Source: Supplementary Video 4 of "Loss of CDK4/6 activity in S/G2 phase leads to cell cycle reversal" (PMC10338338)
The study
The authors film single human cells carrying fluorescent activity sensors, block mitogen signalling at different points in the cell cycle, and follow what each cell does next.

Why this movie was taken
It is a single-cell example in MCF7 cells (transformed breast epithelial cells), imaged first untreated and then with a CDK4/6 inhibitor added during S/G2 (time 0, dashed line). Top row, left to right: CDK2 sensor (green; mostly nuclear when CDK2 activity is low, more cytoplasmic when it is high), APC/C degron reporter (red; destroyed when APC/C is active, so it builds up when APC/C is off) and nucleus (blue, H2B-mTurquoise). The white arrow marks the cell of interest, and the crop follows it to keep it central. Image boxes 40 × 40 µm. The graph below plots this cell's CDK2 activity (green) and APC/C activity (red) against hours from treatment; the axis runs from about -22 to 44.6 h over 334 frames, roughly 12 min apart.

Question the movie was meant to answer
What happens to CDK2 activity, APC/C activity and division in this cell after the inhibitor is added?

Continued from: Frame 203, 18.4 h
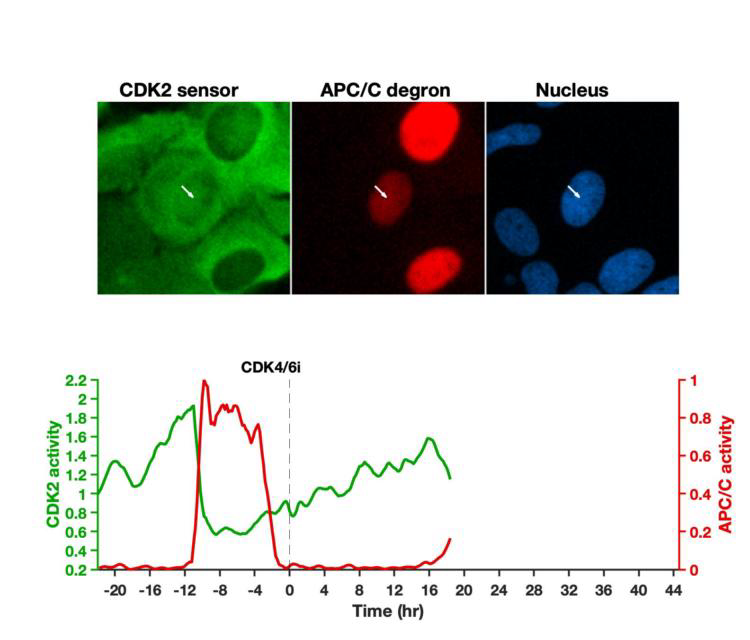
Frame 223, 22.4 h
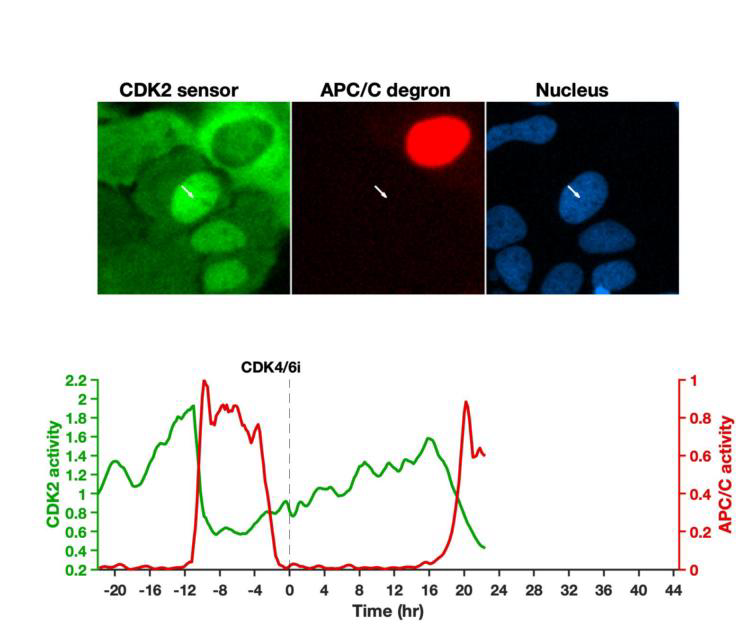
The marked cell completes its exit from S/G2 without dividing, entering a G1-like, probably quiescent state with CDK2 low and the APC/C on. Its degron is essentially gone by 19.8 h and plotted APC/C peaks near 0.9. CDK2 falls to about 0.43, below its earlier G1 level, as the sensor concentrates in the nucleus. That nucleus stays single, oval and uncondensed throughout. The later APC/C drop to about 0.6 brings no degron back, so it isn't inactivation. APC/C-Cdh1 probably now destroys cyclin A and locks in the decline.

Its own sister takes the other route. The sister's chromatin condenses at 20.0 h, its chromosomes lie partly scattered off the plate at 20.2-20.4 h, they separate at 20.6 h, and by 20.8 h two degron-free nuclei replace it; both later accumulate sensor. The marked nucleus carries as much total H2B signal as the sister's did just before mitosis, and about twice that of each new nucleus. It has therefore probably replicated most or all of its DNA and holds close to 4N, though H2B is only a proxy. Another neighbour keeps its degron. Sisters given the same drug at the same stage thus reach opposite outcomes, probably depending on whether mitosis begins before CDK2 activity decays.

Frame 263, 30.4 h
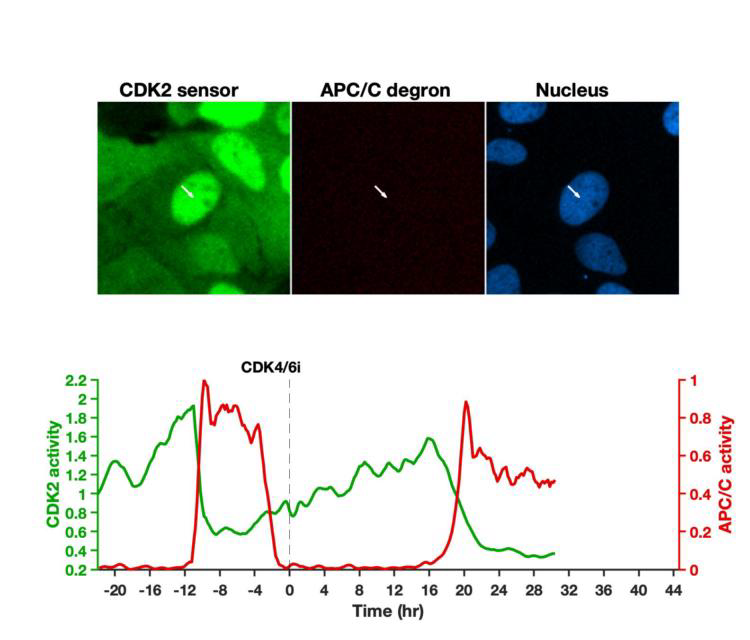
The marked cell stays in its low-CDK2, APC/C-on state under CDK4/6 inhibition, so its exit from S/G2 now looks stable. CDK2 flattens by about 24 h and eases from 0.43 to roughly 0.35, with sensor concentrated in its single, uncondensed nucleus. In its untreated G1, CDK2 began rising about 5 h after mitosis; here it stays at the floor for at least 6 h, probably because Rb remains active and E2F cannot rebuild cyclins E and A. Plotted APC/C drifts from 0.6 to about 0.45, but no degron returns. That value is probably poorly constrained with little reporter left to measure, so it isn't inactivation. This supports quiescence, but doesn't show irreversibility.

The remaining degron-rich neighbour divides in drug. At 22.8 h it rounds up and its degron spreads through the cell, at 23.4 h it has split into two bodies in which degron is fading, and at 23.6 h the reporter is gone. A nucleus rich in sensor then re-forms in the flattening cell, so CDK2 has been reset. Its H2B is too weak to show chromosomes, but rounding, cleavage and abrupt degron loss identify mitosis. The upper of the sister's two daughters also keeps sensor in its nucleus and gains no degron.

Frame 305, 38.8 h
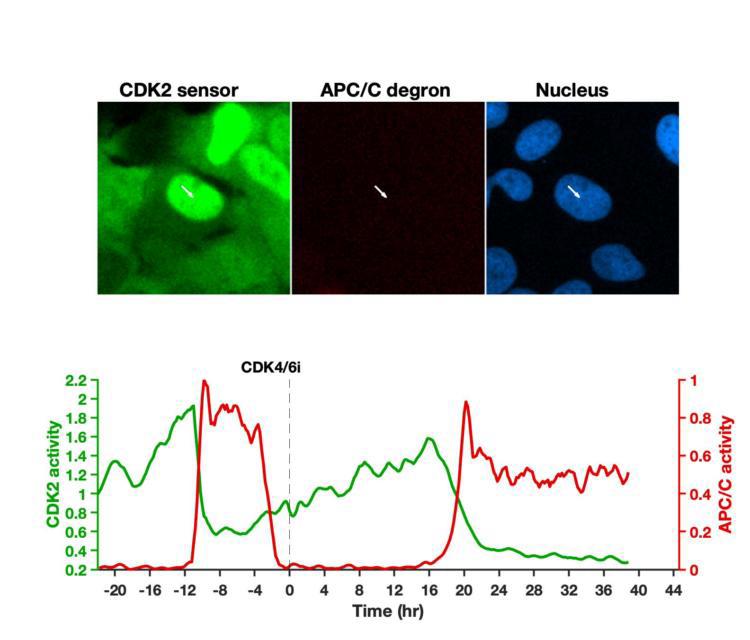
The marked cell holds its low-CDK2, APC/C-on state throughout, which strengthens the case for stable quiescence-like arrest. CDK2 drifts from about 0.35 to 0.27, the sensor stays concentrated in a single uncondensed nucleus, and no degron returns. Plotted APC/C wobbles around 0.5 without trend. CDK2 has now stayed at its floor for about 15 h, against about 5 h before it began rising in untreated G1. Persistent Rb activity, perhaps with p21 or p27, probably keeps cyclins E and A from rebuilding.

The cell just below, one of the sister's daughters, differs under the same drug: after holding sensor strongly in its nucleus until about 34 h, it lets the sensor nearly even out from about 36 h, suggesting that CDK2 is rising. It has no degron, so its APC/C is probably still on. Incomplete CDK4/6 block or residual Rb phosphorylation could allow this, which qualifies my earlier view that degron-free cells struggle to rebuild CDK2. Overlapping cytoplasm from other cells could also mimic it. A faintly degron-positive nucleus also appears at the field edge by 37.4 h, but it may simply have moved in.

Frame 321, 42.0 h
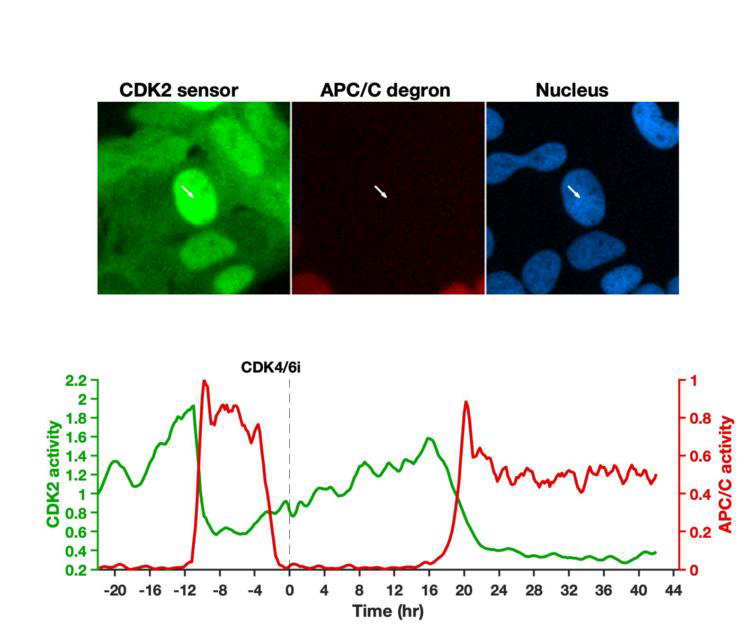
The marked cell remains arrested about 42 h into CDK4/6 inhibition, with CDK2 low and no sign of re-entry. Plotted CDK2 rises from about 0.27 to 0.38 by 41 h and then flattens. This only restores its level soon after exit, still below the 0.6 of its untreated G1, and the sensor stays concentrated in a single, uncondensed nucleus. No degron accumulates and plotted APC/C wobbles near 0.5, so cyclin A probably remains unstable. The rise may be weak, transient activity or noise as the cell turns and its nucleus changes shape.

The sister's daughter just below regains nuclear sensor from about 39.8 h and stays degron-free, so the CDK2 rise I inferred at 38.8 h was not sustained, or only reflected overlapping cytoplasm.

Degron-positive cells enter at the field edge, so some cells still have APC/C off in drug. Their histories are unseen, so they may be new S-phase entrants or slow S/G2 cells.

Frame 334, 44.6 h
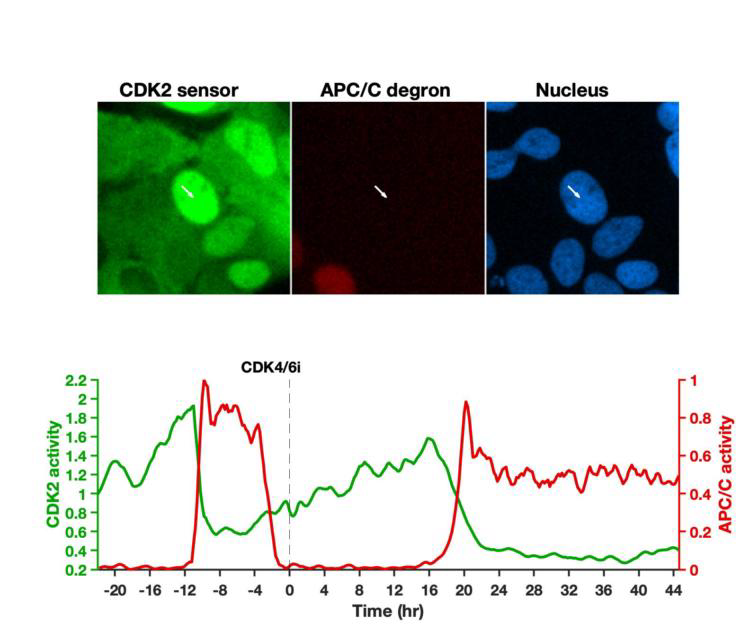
The marked cell ends the movie still arrested, 44.6 h into CDK4/6 inhibition and about 24 h after losing its degron. Plotted CDK2 edges from 0.38 to just above 0.4, still below the 0.6 of its untreated G1. The sensor stays concentrated in a single, uncondensed nucleus, and no degron returns. Any slow CDK2 recovery is therefore too weak to switch off the APC/C here.

The sister's daughter just below is also still degron-free with nuclear sensor, about 24 h after its birth in drug, against about 7 h of APC/C-on G1 before drug. Both routes therefore end in a low-CDK2, APC/C-on state, one without division and one after it. The marked nucleus holds about 1.7 times that daughter's H2B signal, which still fits about 4N against 2N.

At the field edge, a degron-positive cell moves further in, and its nucleus excludes the sensor. It thus has active CDK2 with APC/C off despite the drug, although its history remains unseen.

The marked cell inactivated APC/C before drug, spent about 17 h in S/G2, then reversed without mitosis. APC/C inactivation therefore did not commit it to divide. CDK2 activity probably outlasted CDK4/6 inhibition only while cyclin A persisted, making division a race against its decay. Cyclin A and Rb were not measured, and without drug washout, permanence remains untested.

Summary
Mitogen-driven CDK4/6 starts Rb phosphorylation, releasing E2F to make cyclins E and A. CDK2 rises and APC/C-Cdh1 turns off near S-phase entry, stabilising cyclin A (known from other work). Untreated, the mother cell's CDK2 climbed to 1.9 with APC/C off. It reached anaphase at -10.0 h and cleared its degron by -9.8 h. The marked daughter spent G1 with CDK2 near 0.6 and APC/C on, then inactivated APC/C between -3.6 and -1 h, closely matched by its sister. Under CDK4/6 inhibitor it kept advancing: CDK2 rose unevenly from 0.8 to about 1.6 by 16 h, with degron accumulating until about 14 h. It then reversed. Degron began to fall near 15.5 h and was gone from an intact, uncondensed nucleus by 19.8 h, while CDK2 fell to 0.43 by 22.4 h. CDK2 stayed near 0.27-0.43 until 44.6 h. The sister instead raised its CDK2 further after 14 h and divided at 20.0-20.8 h. Cyclin A decay, as Rb regains control of E2F, probably drove the exit, with returning APC/C reinforcing it; neither cyclin A nor Rb was measured.

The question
After inhibitor, CDK2 activity first rose for about 16 h while APC/C stayed off. CDK2 then collapsed, APC/C reactivated, and the cell did not divide. For this cell the answer is clear. The 6.2 and 15.4 h frames show continued S/G2 progress, 18.4 h shows the reversal, 22.4 h shows a single nucleus with low CDK2 and no degron, and 44.6 h shows the state persisting; -10.0 and -9.8 h give the untreated division. APC/C inactivation thus did not commit this cell to mitosis. The brief CDK2 dip at drug addition is probably handling, since the study's vehicle-treated MCF-10A example dips too; that cell then divided about 6 h later. The study's MCF-10A and U2OS inhibitor examples show the same kind of reversal. Mechanism and frequency remain open: the sister and other neighbours divided in drug, there is no vehicle-treated MCF7 cell, and permanence was not tested by washout.

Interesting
1. Sister cells choose differently in the same drug: they shared birth, APC/C timing and drug exposure, yet one divides at 20.0-20.8 h while the marked cell is exiting. Their CDK2 sensors matched until about 14 h, then the sister's rose, before the marked cell lost degron. Fate may depend on reaching mitosis before CDK2 decays. The difference is clear, the cause moderately likely. Test: follow many sister pairs, and slow or speed mitotic entry.

2. The arrested cell's CDK2 reading (0.27-0.43) is below its untreated G1 (0.6). Direct sensor phosphorylation by CDK4/6 is unlikely, because CDK4/6 inhibition left a sensor of this type unchanged in cells lacking cyclins E and A (PMC7213986). Loss of residual cyclin E, or p21/p27, is more likely. Both other reversal examples also settle below their G1 level, so confidence in the offset is moderate. Test: delete p21 or p27, and measure cyclin E.

3. The arrested cell probably holds about 4N DNA. At 19.8 h its total H2B signal equalled its sister's just before mitosis and was about twice that of each of the sister's daughters. Re-entry could then cause re-replication. Confidence is moderate, since H2B is a proxy and its signal drifts up during arrest. Test: stain DNA after the movie, then wash out drug and track EdU incorporation.

4. Two drug-treated mitoses with clearly visible chromosomes (8.4-9.2 h and 20.0-20.8 h) had chromosomes scattered off the plate, whereas two before drug looked clean. Micronuclei have been reported to build up in cancer cells kept in CDK4/6 inhibitor (PMC8922273). Confidence is low with so few divisions in an unstable line. Test: score segregation errors against time in drug.

